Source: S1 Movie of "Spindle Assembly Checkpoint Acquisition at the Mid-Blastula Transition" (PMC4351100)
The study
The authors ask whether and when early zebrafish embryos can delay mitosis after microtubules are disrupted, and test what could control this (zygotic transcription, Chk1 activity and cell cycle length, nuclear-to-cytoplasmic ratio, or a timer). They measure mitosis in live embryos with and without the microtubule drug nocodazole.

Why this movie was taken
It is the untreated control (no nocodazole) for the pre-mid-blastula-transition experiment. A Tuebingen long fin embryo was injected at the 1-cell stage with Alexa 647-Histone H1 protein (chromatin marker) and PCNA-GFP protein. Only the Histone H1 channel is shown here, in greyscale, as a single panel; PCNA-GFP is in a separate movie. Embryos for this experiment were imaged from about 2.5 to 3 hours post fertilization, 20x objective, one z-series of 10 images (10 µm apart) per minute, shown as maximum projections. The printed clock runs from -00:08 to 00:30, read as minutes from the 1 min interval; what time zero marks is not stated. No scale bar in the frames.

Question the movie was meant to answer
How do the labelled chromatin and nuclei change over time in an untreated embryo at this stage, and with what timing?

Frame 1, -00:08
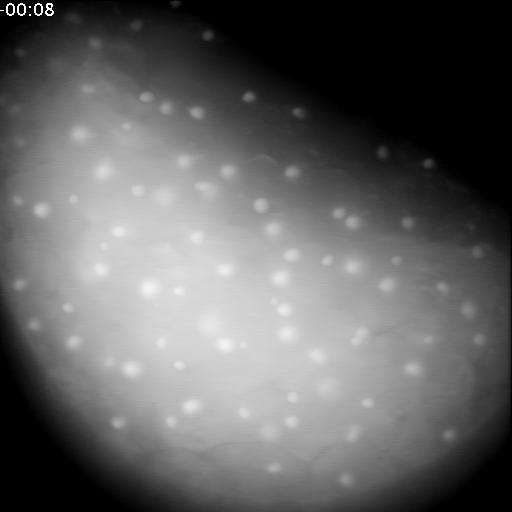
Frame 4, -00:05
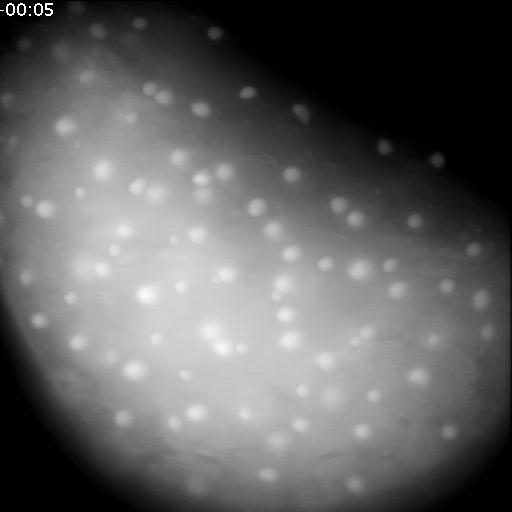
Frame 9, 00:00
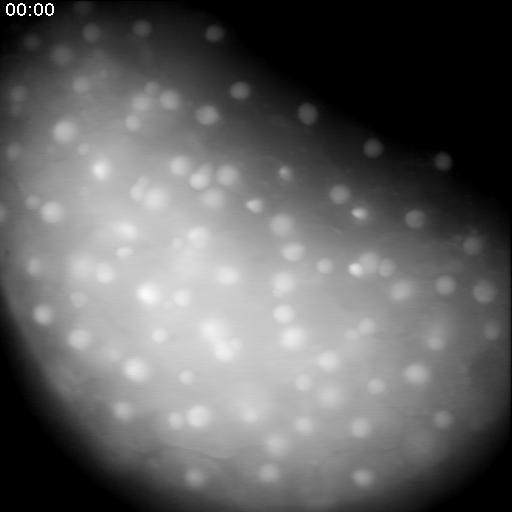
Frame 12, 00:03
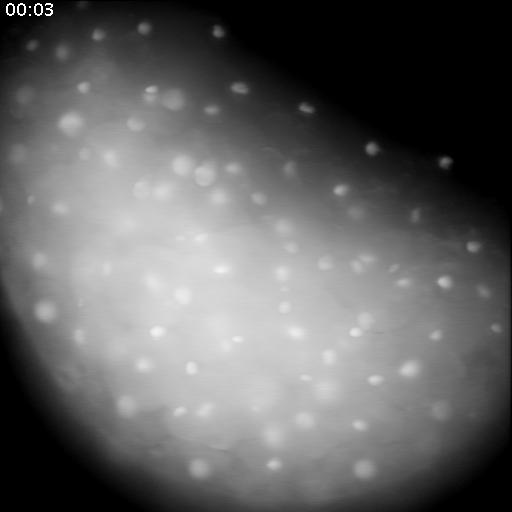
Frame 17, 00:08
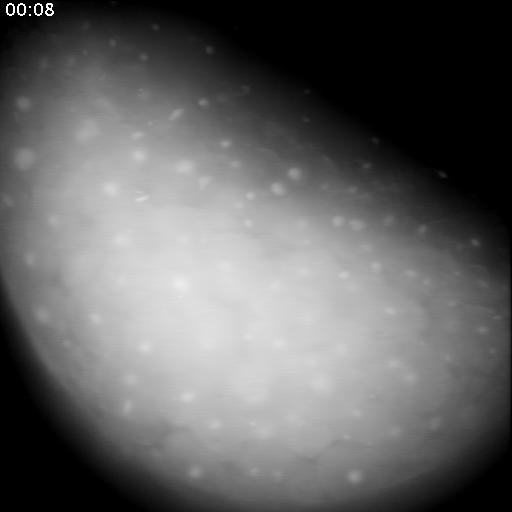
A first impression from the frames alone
One cell sits out a whole division round, then divides alone. Seen: the nucleus is small at -00:08, stays a large interphase disc while almost all neighbours divide, condenses alone at 00:15, forms a plate-like bar at 00:16-00:18, and fades by 00:20 without clearly resolved daughters. The notes report that it keeps PCNA until 00:15. Its interphase is therefore at least 20 min, against about 12 min in the earliest lineage. Inference: this blastomere may have lengthened its cycle one round before its neighbours. It could also be a polyploid cell, a damaged cell, or a marginal cell already on the way to a yolk syncytial or other slow fate. Precocious lengthening in a single cell would favour a cell-autonomous trigger over an embryo-wide timer.

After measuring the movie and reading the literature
One late-dividing cell, delayed, not skipping a round
In one untreated zebrafish embryo just before its cell cycles slow down, one cell near the picture's edge stayed in interphase about 20 minutes while the other tracked cells of its round had divided or were dividing, then divided into two daughters; why it was late is untested, and unequal cycle lengths at this stage are already known.

Untested first: whether this cell's delay is a cell-autonomous, early lengthening of the cycle would need cell volume, DNA content, lineage, Chk1 state and more untreated embryos. None is available. What follows is one cell in one embryo.

Early zebrafish blastomeres divide in near-synchronous rounds that lose their common rhythm at about the tenth cycle. The question was whether one cell sits out a round.

The cell is real. Its nucleus, near the left border, can be followed without a gap in chromatin and PCNA. PCNA enters at -00:06 and leaves at 00:15, an interphase of about 20 minutes. Of 94 tracked nuclei in this round, 93 lose PCNA earlier; the mean end is frame 11.3 +/- 2.4, and position in the field does not explain this cell's frame 23.

Three parts of the first account need correction. The cell does not miss a round: it performs that division late, a few minutes before the next round begins. It does not fade without daughters: two nuclei regain PCNA together at frame 32, either side of the plate position, after about 8 minutes, the usual length of mitosis here. And its lead is smaller than my tracker gave. Two neighbours that appeared in the same frame were lost by the tracker at a field shift; by hand they last to about frames 17-18 and 19-20, so the lead is about 3-4 minutes.

Some results cut against an easy story. A fourth nucleus that appeared in the same frame, cut by the border, lasted only 9 frames, so being born late does not by itself make a cell slow. This cell's 21 frames slightly exceeds all 104 completed interphases of the next round (median 16, range 10-20). The young nucleus has two lobes that merge, which leaves polyploidy or nuclear fusion open; its condensed chromatin signal is not raised, but the projection makes that test weak.

The likeliest reading is the slow tail of ordinary variation as synchrony breaks down (inference, about 60%). Damage and marginal fate remain open. The nocodazole-treated embryo also has about five first-round stragglers overlapping the next round, clustered in one region, but no isolated cell; it is not a fair control.

The paper does not report this cell in any of its four figures or its text. Variation of cycle length within a cleavage stage and loss of synchrony at cycle 10 are published. This is one more example of a known kind, of low interest alone.

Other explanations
1. Polyploidy or two sister nuclei fusing (about 15%). For: PCNA and H1 show two touching lobes at frames 4-8 that become one disc by frame 9; the mature nucleus is among the larger signals nearby (PCNA sum 10228 against A 4744, B 7676, but C 12410). Against: lobes lie about 10 px apart against about 28 px for its own daughters; H1 is one mass in frames 1-3; its condensed H1 (3100-4818) lies within other condensed figures (780-5552), a weak test because the 2D signal depends on depth. Merging karyomeres in one nucleus would look the same.
2. Damage, DNA lesions or light stress (about 10%). For: single extreme cell. Against: normal-looking plate, mitosis and daughters. Untested.
3. Early yolk-syncytial or marginal fate (about 8%). For: edge of the view. Against: the left border is the field limit, not shown to be the blastoderm margin. Untested.
4. Different nuclei at one projected place (about 4%). Against: PCNA never drops out from frame 4 to 23 and the nucleus stays full size at frames 17-20 when nearby new nuclei are small.
5. Division wave alone (about 3%): residual 11.2 frames.
6. Splice or clock fault: rejected; neighbours divide in the same frames and both channels agree.

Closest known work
Nearest: PMC6370886 (passages opened), live H2B imaging in zebrafish: cycle length varies among cells of a single cleavage stage (citing earlier work), with lengthening S phase and growing asynchrony before the MBT. Same: cell-level variation before the MBT. What is left as new: only this one example, about 20 min against a round where 93 of 94 finished earlier.
PMC13680386 (passages opened), fixed zebrafish embryos: synchrony drops sharply at cycle 10, chaotic local patterns in cycles 10-11. Population level, no single cell followed live.
PMC13079308 (passages opened), review: local variation may shift N:C thresholds in individual cells; single-cell heterogeneity not fully characterised.
PMC3131289 (passages opened): asynchronous cleavage in medaka before the MBT.
PMC8228447 (passages opened): review; local groups crossing a mitotic threshold at different times give patches.
Kane and Kimmel 1993 is cited by these papers; not available to open.

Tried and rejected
Skipped a whole round: rejected, it divides once, late. No daughters: rejected, two PCNA nuclei at frame 32. Identity swap: rejected on continuity. Position wave: leaves 11 frames, though the fit uses truncated ends for A and B. Raised chromatin: not seen, depth limited. "7-frame lead": withdrawn, A and B were truncated by the tracker. "Late-born cells are all slow": withdrawn; of 4 clean frame-3 births one lasted 9 frames at the border, and most other tracks starting at frames 2-6 are tracker restarts or defocused objects. The radius-13 follower jumped to other nuclei for A and B and was discarded. Nocodazole embryo: regional stragglers, no isolated match.

